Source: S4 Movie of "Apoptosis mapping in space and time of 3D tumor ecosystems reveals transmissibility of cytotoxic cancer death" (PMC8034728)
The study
The authors grow human cancer cells in 3D collagen gels inside microfluidic chips, alone or with immune cells or fibroblasts, and develop video-analysis software (STAMP) that tracks cancer cells and maps apoptosis in time and space.

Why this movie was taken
It is the co-culture condition of the T-cell experiment; S3 Movie shows the same cancer cells alone. IGR-Pub lung adenocarcinoma cells are mixed with an autologous cytotoxic T cell clone (P62, from the same patient's tumor-infiltrating lymphocytes) at a 1:1 ratio. Single panel: transmitted light (grey) overlaid with fluorescence. Red is CellTrace Yellow, used to pre-stain only the cancer cells; T cells are unstained. Green is CellEvent Caspase-3/7, a live reporter of apoptotic caspase activity, added to the medium and so not restricted to one cell type. Imaged with a 5X objective every hour for 48 h (49 frames). No clock or scale bar is visible in the frames supplied.

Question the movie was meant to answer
Does caspase signal appear in the cancer cells during co-culture with T cells, and if so when and where?

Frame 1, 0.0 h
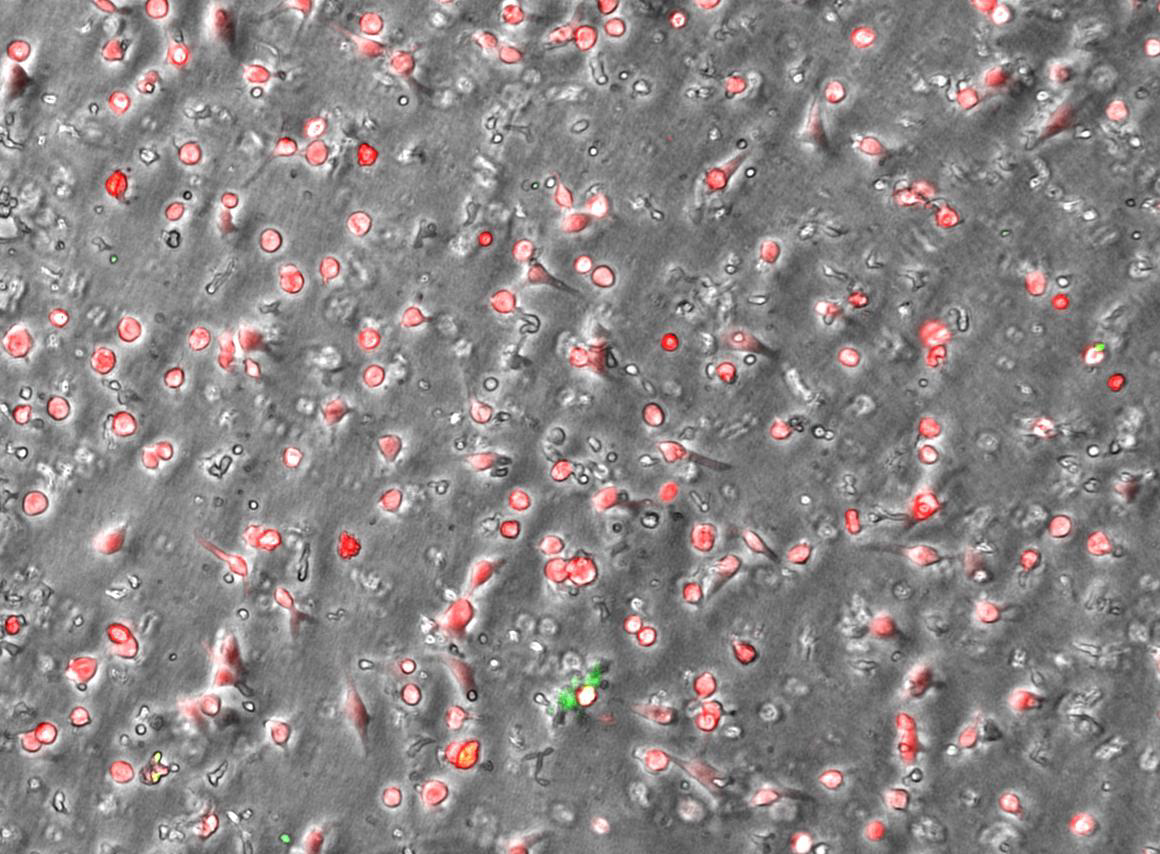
Lung cancer cells and cytotoxic T cells from the same patient share a 3D collagen gel, so the T cells can recognise antigen the tumour actually presents. In other systems, such a T cell crawls through the matrix, docks on a target, and releases perforin and granzymes or engages death receptors. Both routes can activate caspase-3/7, which CellEvent reports as a rise in fluorescence. The movie asks whether and where that signal appears in CellTrace-labelled cancer cells.

At the start the tumour population is largely caspase-negative. Most labelled cells are rounded, but some are already spindle-shaped with long processes, so they have adhered and begun spreading in the collagen. The small unlabelled bodies between them are mostly T cells, probably; many are elongated or bent, as expected of crawling lymphocytes, and several already lie against cancer cells. Contact alone does not show killing.

Caspase reporter is confined to about eight sites. They include a labelled cell in a pair, a tapered positive body beside another labelled cell, and a compact cell flanked by irregular, strongly positive material lacking CellTrace, which could be dying T cells or apoptotic fragments. The rest are mostly small bodies and specks. A few compact, ragged, intensely labelled cells without clear reporter look damaged. This early death may reflect handling during gel loading, or killing before imaging began; one frame cannot separate these.

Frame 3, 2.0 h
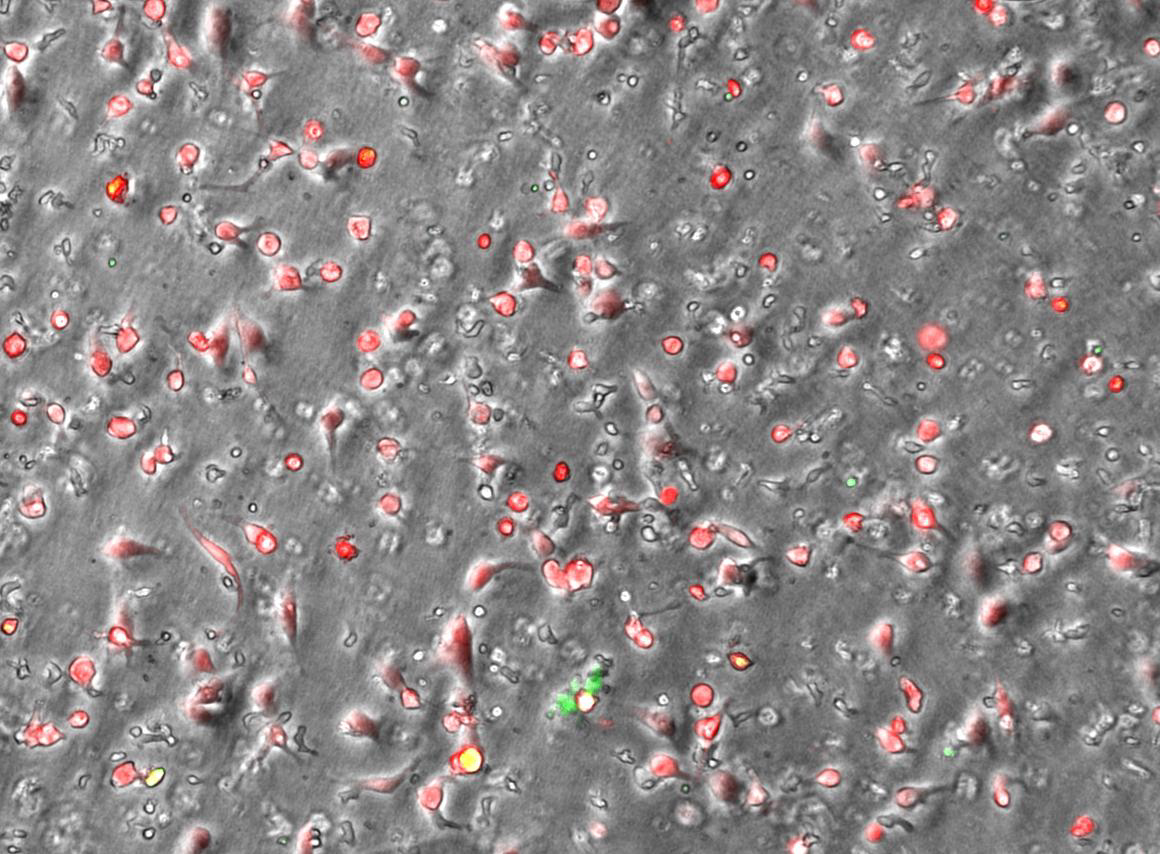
Caspase-3/7 activity is now appearing in more cancer cells, mainly those that were already compact and intensely labelled at the start. The ragged cell noted earlier turns reporter-positive by 1 h and brightens by 2 h, and several other condensed cells follow. This supports the idea that they were already damaged, so their fatal injury probably predates imaging. The reporter may also lag because it must enter the gel, be cleaved and bind DNA. Another ragged cell stays negative, perhaps because it died without caspases or earlier.

One shrunken cancer cell has an unlabelled body against it at 1 h and caspase signal at 2 h. That order fits T-cell killing, but the cell was already compact before this contact was seen. Small round reporter-positive bodies without CellTrace also appear, perhaps dying T cells or fragments.

Most cancer cells remain negative, and more are spreading into spindle shapes. T cells have rearranged between hourly frames, consistent with active crawling.

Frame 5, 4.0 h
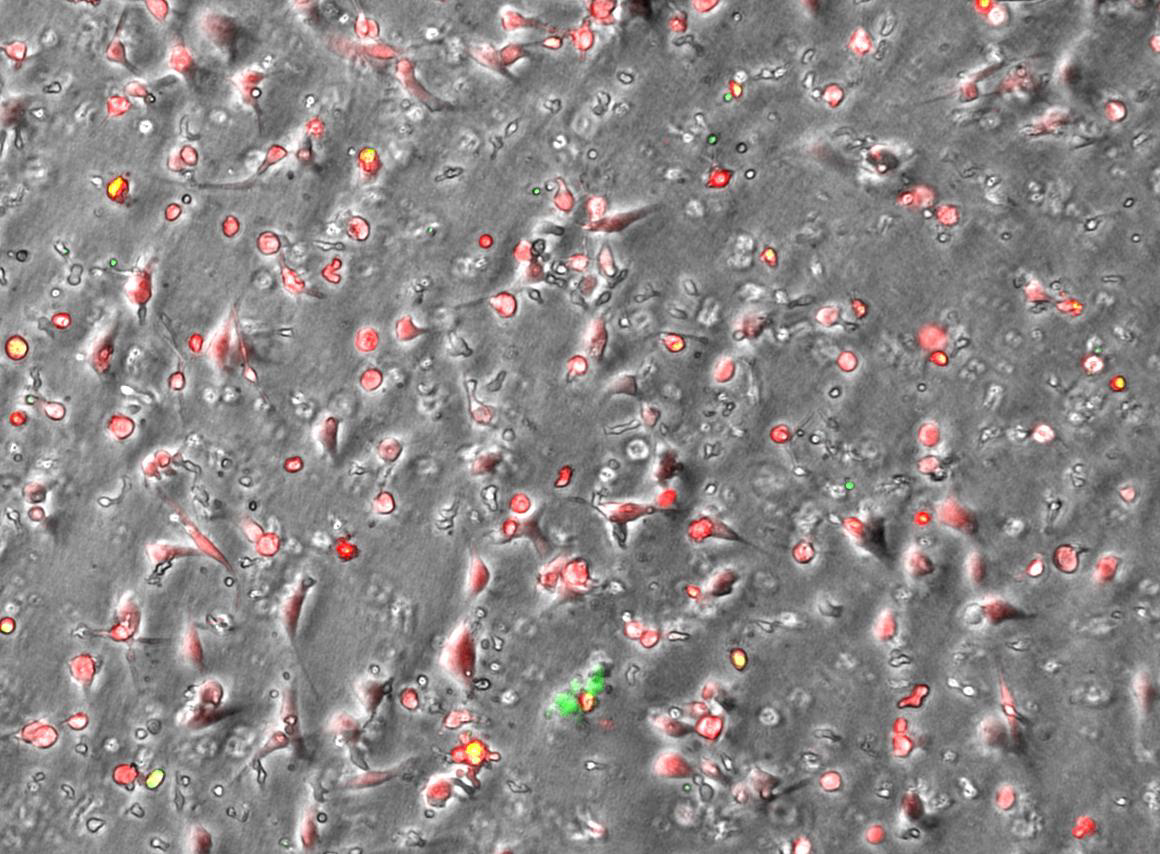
Caspase-3/7 activation is spreading to more cancer cells, though still a minority. Several already condensed cells brighten or turn reporter-positive, as expected if earlier damage is still playing out. A smooth, round labelled cell that was negative at 2 h becomes positive by 3 h and brightens by 4 h, so the signal is no longer confined to visibly damaged cells. No T cell is clearly docked on it, so the trigger stays open.

The strongly positive cell in the pair becomes lobed and irregular by 3 h, consistent with apoptotic blebbing, in which caspase-activated ROCK1 typically drives cortical contraction. Elsewhere, a bright cell turns irregular at 3 h, and a small condensed reporter-positive body lies there at 4 h beside a spreading cell. It has probably shrunk, with unlabelled bodies nearby, but overlapping cells make its identity uncertain.

The cell that was ragged from the first frame shows only a faint central trace of reporter at 4 h, so its visible damage runs hours ahead of detectable caspase activity; slow probe entry or late, weak activation could both explain that. Other cancer cells keep spreading and T cells keep relocating, so the gel supports both populations.

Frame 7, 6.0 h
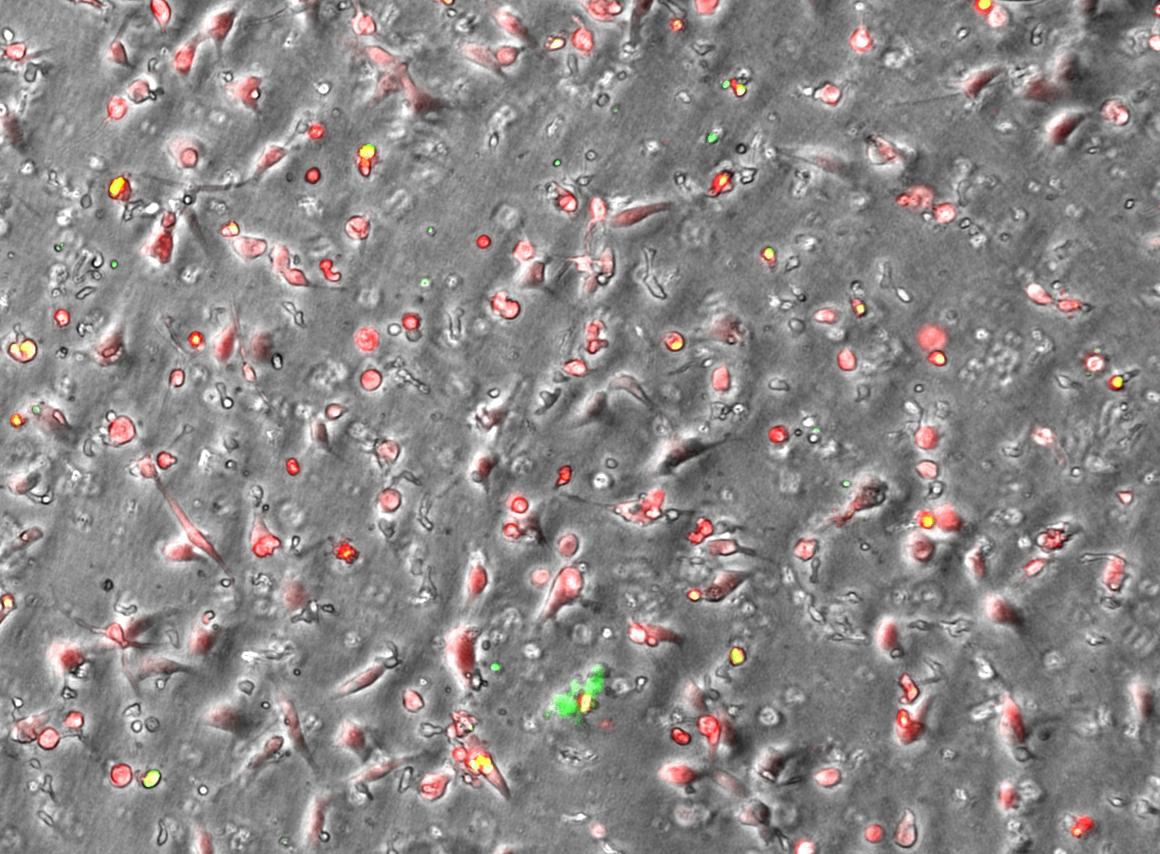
Caspase activation keeps accumulating in single, scattered cancer cells. The clearest case is a small condensed cell beside a spreading neighbour: weakly positive at 4 h, it brightens at 5 and 6 h while the neighbour stays negative, so death is not passing between touching cells here. Several other compact cells also gain signal.

The smooth round cell that activated caspases at 3 h becomes two-lobed by 6 h, probably by blebbing, about three hours after its reporter first rose. The best T-cell candidate so far is another smooth round cell: a thin unlabelled body touches it at 4 h, it is ragged by 5 h with more unlabelled bodies around it, and it shows no clear reporter at 6 h. Contact before damage fits an attack with reporter lag, but a touch in one hourly frame does not prove a lethal hit.

The ragged cell with a faint trace at 4 h is clearly positive by 5 h, and another becomes faintly positive by 6 h, so caspase signal can trail visible damage by hours. A new CellTrace-negative positive body, perhaps a dying T cell, appears at 5 h. Most cancer cells remain negative, many still spreading, while T cells keep redistributing.

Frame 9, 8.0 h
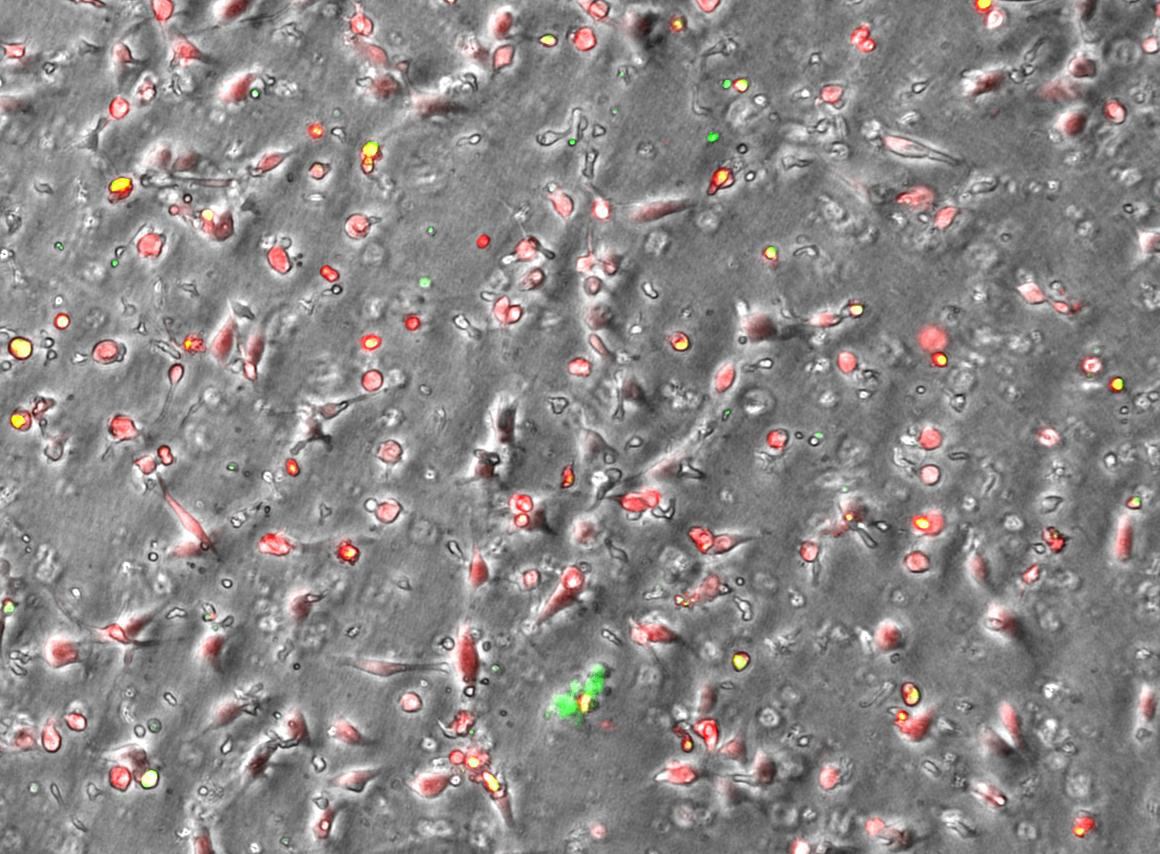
An apparent killing of a spread cancer cell in this interval is better read as two overlapping cells. A compact, intensely labelled cell had already turned ragged by 5 h, and at 6 h its remains are smeared beneath and beside a spread, weakly labelled neighbour, looking like a process. A small reporter spot sits in these remains at 7 h and brightens by 8 h, with elongated unlabelled bodies against them. The spread cell still forms a broad, coherent body beside the spot at 8 h. The caspase signal therefore probably belongs to the corpse, and the T cells arrive at a cell already dying.

A grainy, negative cell condenses and turns positive by 8 h, and several compact cells gain signal, so slower deaths continue. One round positive cell becomes irregular by 7 h, probably blebbing.

The small condensed cell beside its spreading neighbour breaks into reporter-positive specks by 8 h. The neighbour changes outline but stays one reporter-negative body, so death has not passed across that contact. Positive bodies have risen from about eight at 0 h to nearly 40, yet most cancer cells remain negative.

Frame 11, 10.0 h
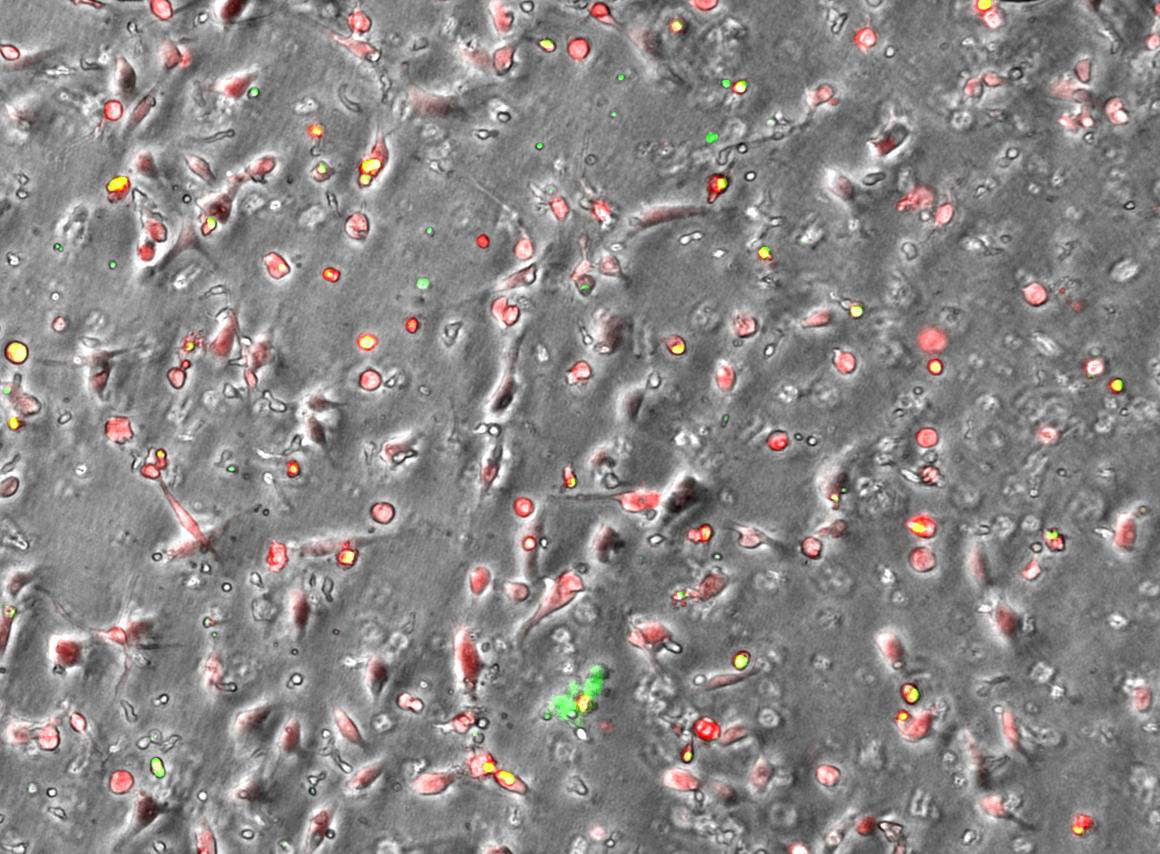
Caspase activation keeps following visible damage, and the most tempting T-cell case does not hold the required order. An intensely labelled cancer cell is already irregular at 8 h, with at most a trace of reporter. By 9 h it is split into two compact parts, one of them weakly positive, and by 10 h that part is clearly positive. Small unlabelled bodies lie near it at 9 h, after the shape change and no earlier than the first signal, so they cannot be shown to have caused the death. The adjoining spindle cell stays negative and puts out processes, so death remains cell by cell. One small round unlabelled body close by begins to show reporter at 10 h, perhaps a dying T cell or a fragment.

The cell that turned ragged at 5 h after an unlabelled body touched it has only a trace of reporter at 8 h and is strongly positive by 9–10 h. Its caspase signal thus trails visible damage by about three to four hours, so a negative ragged cell may simply be early in apoptosis. A third cancer cell becomes ragged without clear reporter. Elsewhere, small positive fragments lie beside a coherent, negative cell body. Most cancer cells remain negative while T cells redistribute.

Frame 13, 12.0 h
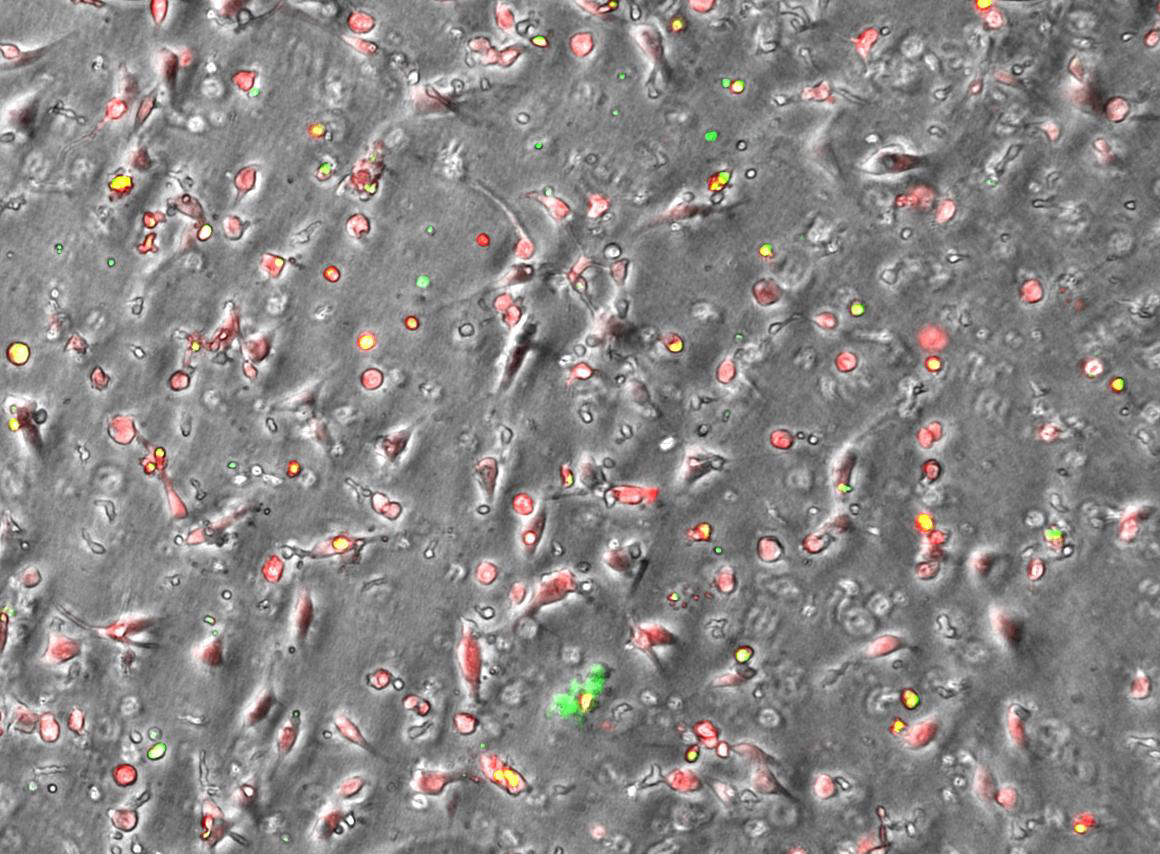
Caspase activation continues cell by cell, now reaching both intact-looking and spread cancer cells. A smooth labelled cell, negative at 10 h, contains a distinct reporter spot by 12 h without having fragmented. Another, near the lower edge, is elongated at 10 h but ragged with a small reporter spot at 12 h. Unlabelled bodies lie nearby, but no clear docking precedes the change, so a T-cell hit is possible rather than shown.

Earlier deaths are progressing. A strongly positive labelled cell turns ragged at 11 h and lies in pieces with less reporter by 12 h, fitting apoptotic disintegration. The small positive fragments noted at 10 h scatter, while the neighbouring cell rounds but stays coherent and negative.

Reporter overlap alone does not identify the dying cell. A spread, faintly labelled cancer cell lies against the long-dead ragged cell at 10 h; by 12 h the bright positive body sits inside its outline and only small scraps remain behind. It has probably engulfed the corpse or is carrying it. Cancer cells are known to take up dead neighbours in other work [PMC6695441]. Another faintly labelled cell keeps positive specks at its end while extending. Most cancer cells remain negative.

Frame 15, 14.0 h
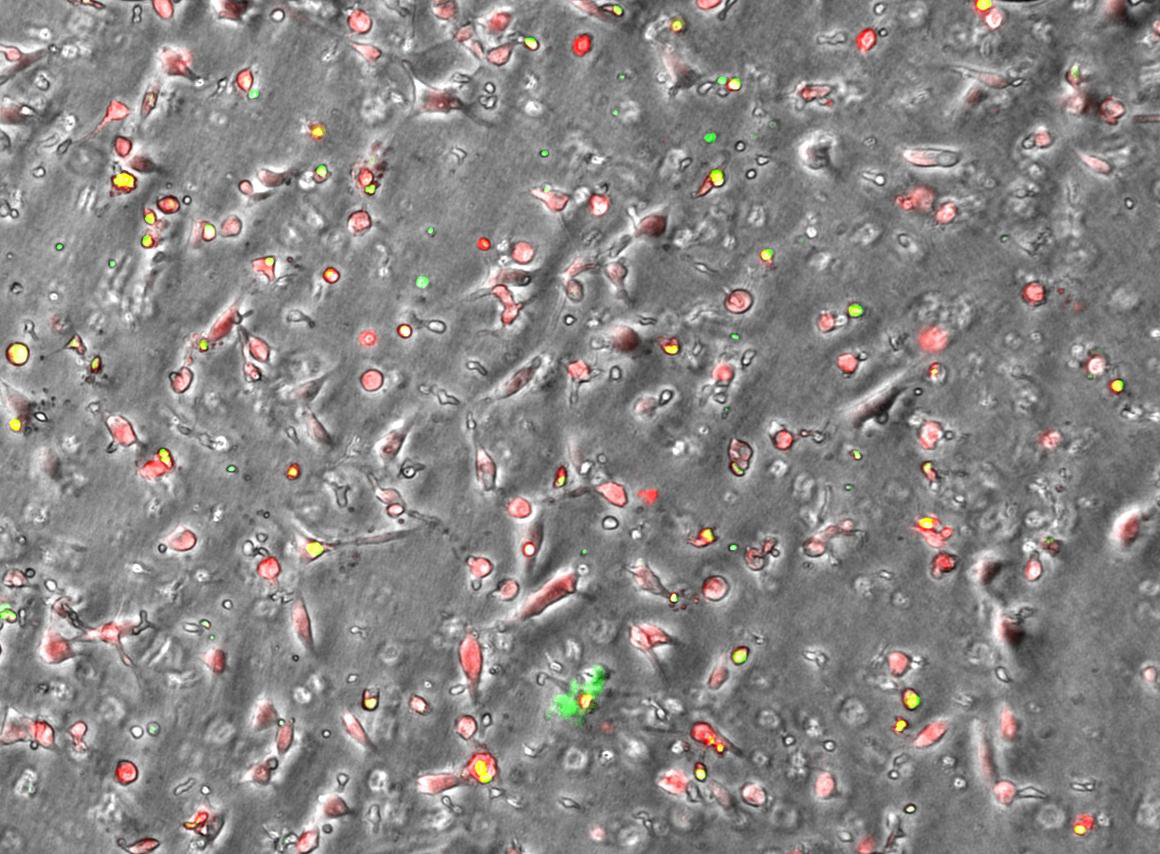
Caspase activation follows loss of spreading in a cancer cell this interval. Probably the same cell is spread at 12 h, rounded with a crenated outline at 13 h, then shrunken and lobed with a reporter spot at 14 h. By contrast, an elongated cell with two bright positive bodies in it draws into one compact mass by 13 h. One of those bodies lay in the old blebbing corpse and the other beside it, so this mass is as likely to be a cell with corpse material as a fresh death.

A smooth, negative cancer cell at 12 h is hourglass-shaped at 13 h, and by 14 h lies in two ragged, still negative parts with a small unlabelled body against one. Rounding followed by an hourglass fits division, perhaps a disturbed one; T-cell attack remains possible, but no contact is seen before the change.

At least one compact positive cell loses most of its reporter by 13 h, perhaps through membrane rupture in late apoptosis, though focus could contribute. Current positives may therefore undercount cumulative deaths.

A spread, faintly labelled cell moves away from the positive speck at its end, leaving it behind. This supports the speck being separate debris or a dying T cell. Most cancer cells remain negative.

